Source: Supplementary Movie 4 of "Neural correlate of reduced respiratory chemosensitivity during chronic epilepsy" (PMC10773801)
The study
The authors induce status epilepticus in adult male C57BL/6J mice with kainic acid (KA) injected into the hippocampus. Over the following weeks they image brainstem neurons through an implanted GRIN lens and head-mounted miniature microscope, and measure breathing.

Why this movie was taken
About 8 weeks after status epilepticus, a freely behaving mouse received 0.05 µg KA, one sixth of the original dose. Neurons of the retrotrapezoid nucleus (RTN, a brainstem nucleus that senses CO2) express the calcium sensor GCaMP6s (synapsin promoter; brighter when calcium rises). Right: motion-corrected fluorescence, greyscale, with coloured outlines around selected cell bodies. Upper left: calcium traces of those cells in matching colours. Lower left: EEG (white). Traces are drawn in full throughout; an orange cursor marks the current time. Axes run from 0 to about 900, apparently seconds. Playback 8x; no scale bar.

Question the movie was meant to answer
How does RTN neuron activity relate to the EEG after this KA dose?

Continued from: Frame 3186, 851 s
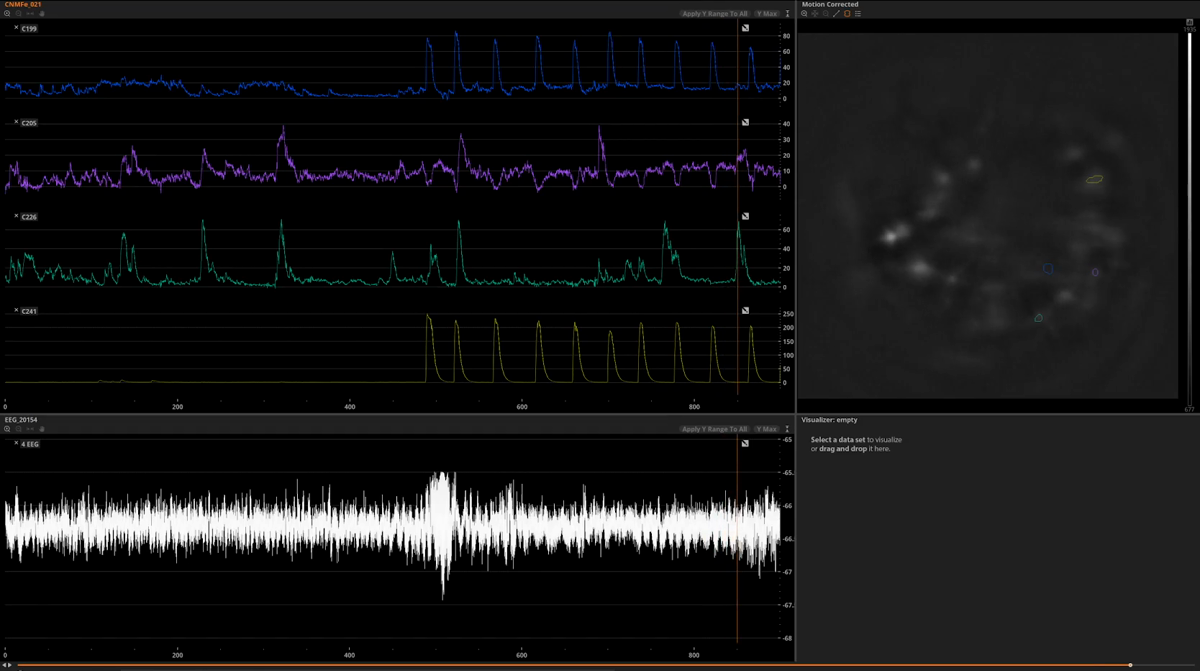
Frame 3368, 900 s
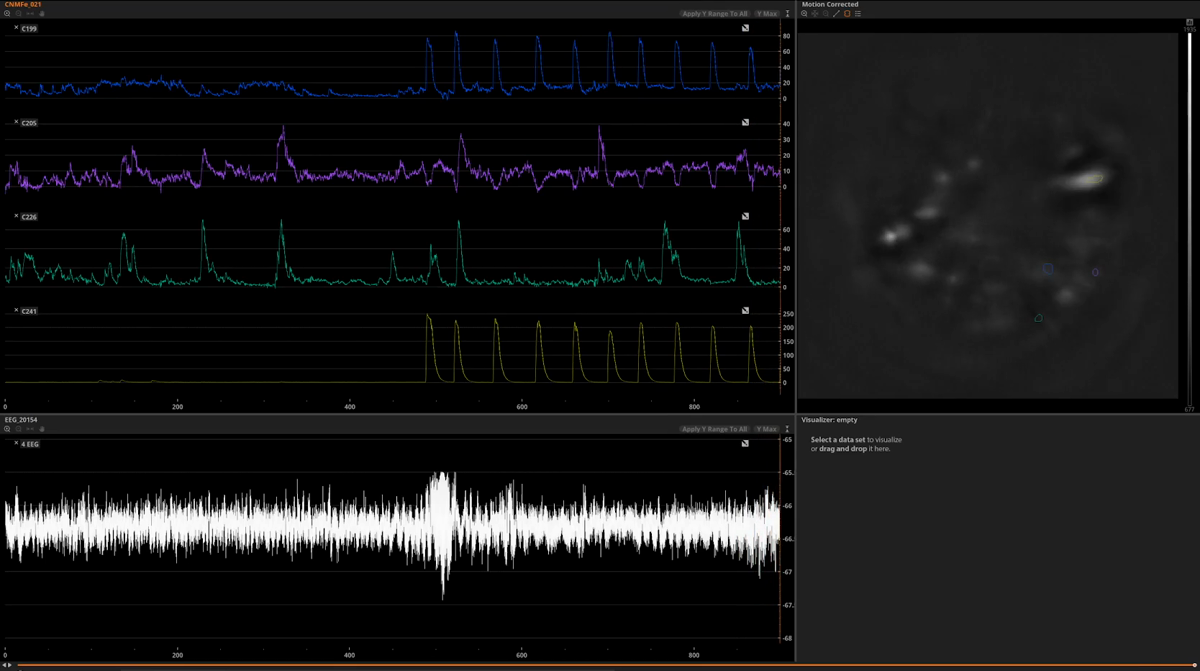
C241 completes a tenth discharge and, as the recording ends, starts an eleventh, so its slow cycle has outlasted the large EEG burst by more than six minutes. The tenth begins near 864 s, about 45 s after the ninth. Its soma is brilliant at 868 s, has nearly faded by 876 s and is dark at 884–892 s. The last glow follows after roughly 35 s, and C241's trace turns sharply upward in the final second, with C199's rising and C205's falling alongside it as in the earlier discharges.

The final glow is weighted toward C241's flank because the recording stops during the rise. Flank before soma was also the order in seven of the ten earlier onsets, the rest being caught too late or displaced. That makes a proximal process, or an input arriving there, likelier than chance, without excluding an overlapping neighbour.

C241 fires early in the modest late EEG swell, then stays silent through much of it. Onset of its cycling therefore coincides with the large EEG burst, but later discharges do not track amplitude. The burst, or a shared drive, may have shifted C241 and the spots around C199 into an oscillatory state. The left-hand cluster stays steady, so cycling remains confined to part of the field, and its effect on breathing is untested here.

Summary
RTN neurons normally help match breathing to CO2. GCaMP6s here reports their calcium, a slow proxy for spiking. Until about 482 s the EEG is moderate and steady. In this period C226, usually with C205, and three unselected patches fire together at about 138, 230, 320 and 450 s, C199 drifts largely with tissue movement, and C241 is almost flat. As the EEG begins to rise, a lower soma of the left-hand cluster and an elongated structure outside C241 start to brighten. At 490 s C241 switches on within a second or two, with C199 and the spots around it. C241 is nearly dark by 503 s, whereas the elongated structure peaks near 510 s, close to the EEG maximum at 508 s, and the left-hand soma stays bright. The widest recruitment comes at about 524–530 s, just after the EEG burst, and includes C226 and C205. C241 then repeats every 32–50 s, giving ten discharges and the start of an eleventh at 899 s. Bursts that end themselves and then recover would explain the cycle; calcium-activated potassium current, inhibition or patterned synaptic input are candidate mechanisms.

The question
The movie answers this partly: different RTN elements relate to the EEG in different ways. An unselected elongated structure follows the burst's amplitude, and a left-hand soma is active throughout it and for some 25 s afterwards. C241 and C199 relate to it only at onset: they ignite as the burst begins, fall while it grows, stay silent through the 580–590 s swell and still cycle at the end. C205 and C226 are active long before the burst and peak just after it. The outlined cells alone would hide the elements that follow the seizure. In the companion RTN recording during status epilepticus, two cells peak with successive EEG bursts, so following the EEG is not unusual. With one large burst in one recording, and no vehicle control shown, neither KA nor the seizure can be assigned as cause. The time scale does not show which region leads, and breathing is not shown.

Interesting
First, C241's cycling outlasts the burst by more than six minutes. The burst, or a drive shared with it, may have moved the cell and the spots around C199 into a lasting oscillatory state. I am confident of the cycling but unsure of its cause; repeated KA and vehicle recordings with plethysmography and blood-gas measurements, plus slice electrophysiology with synaptic blockers, would test it.

Second, C241's far flank brightens before its soma in seven of ten discharges, and the spots around C199 usually run slightly ahead too. An input reaching both places, or a proximal process leading the soma, would fit. My confidence in the order is moderate, since one discharge was displaced by tissue movement and background filtering shapes the image; faster two-photon imaging of sparsely labelled cells would resolve it.

Third, C205 dips with all ten completed discharges, and its outline dims slightly. This could mean inhibition, but C205 borders the brightened spots around C199, and C226's surroundings darken as well, so filtering or signal separation could cause it. My confidence is low. Re-extracting unfiltered fluorescence, then activating C241-like cells while recording neighbours with GABA and glycine receptors blocked, would distinguish these.

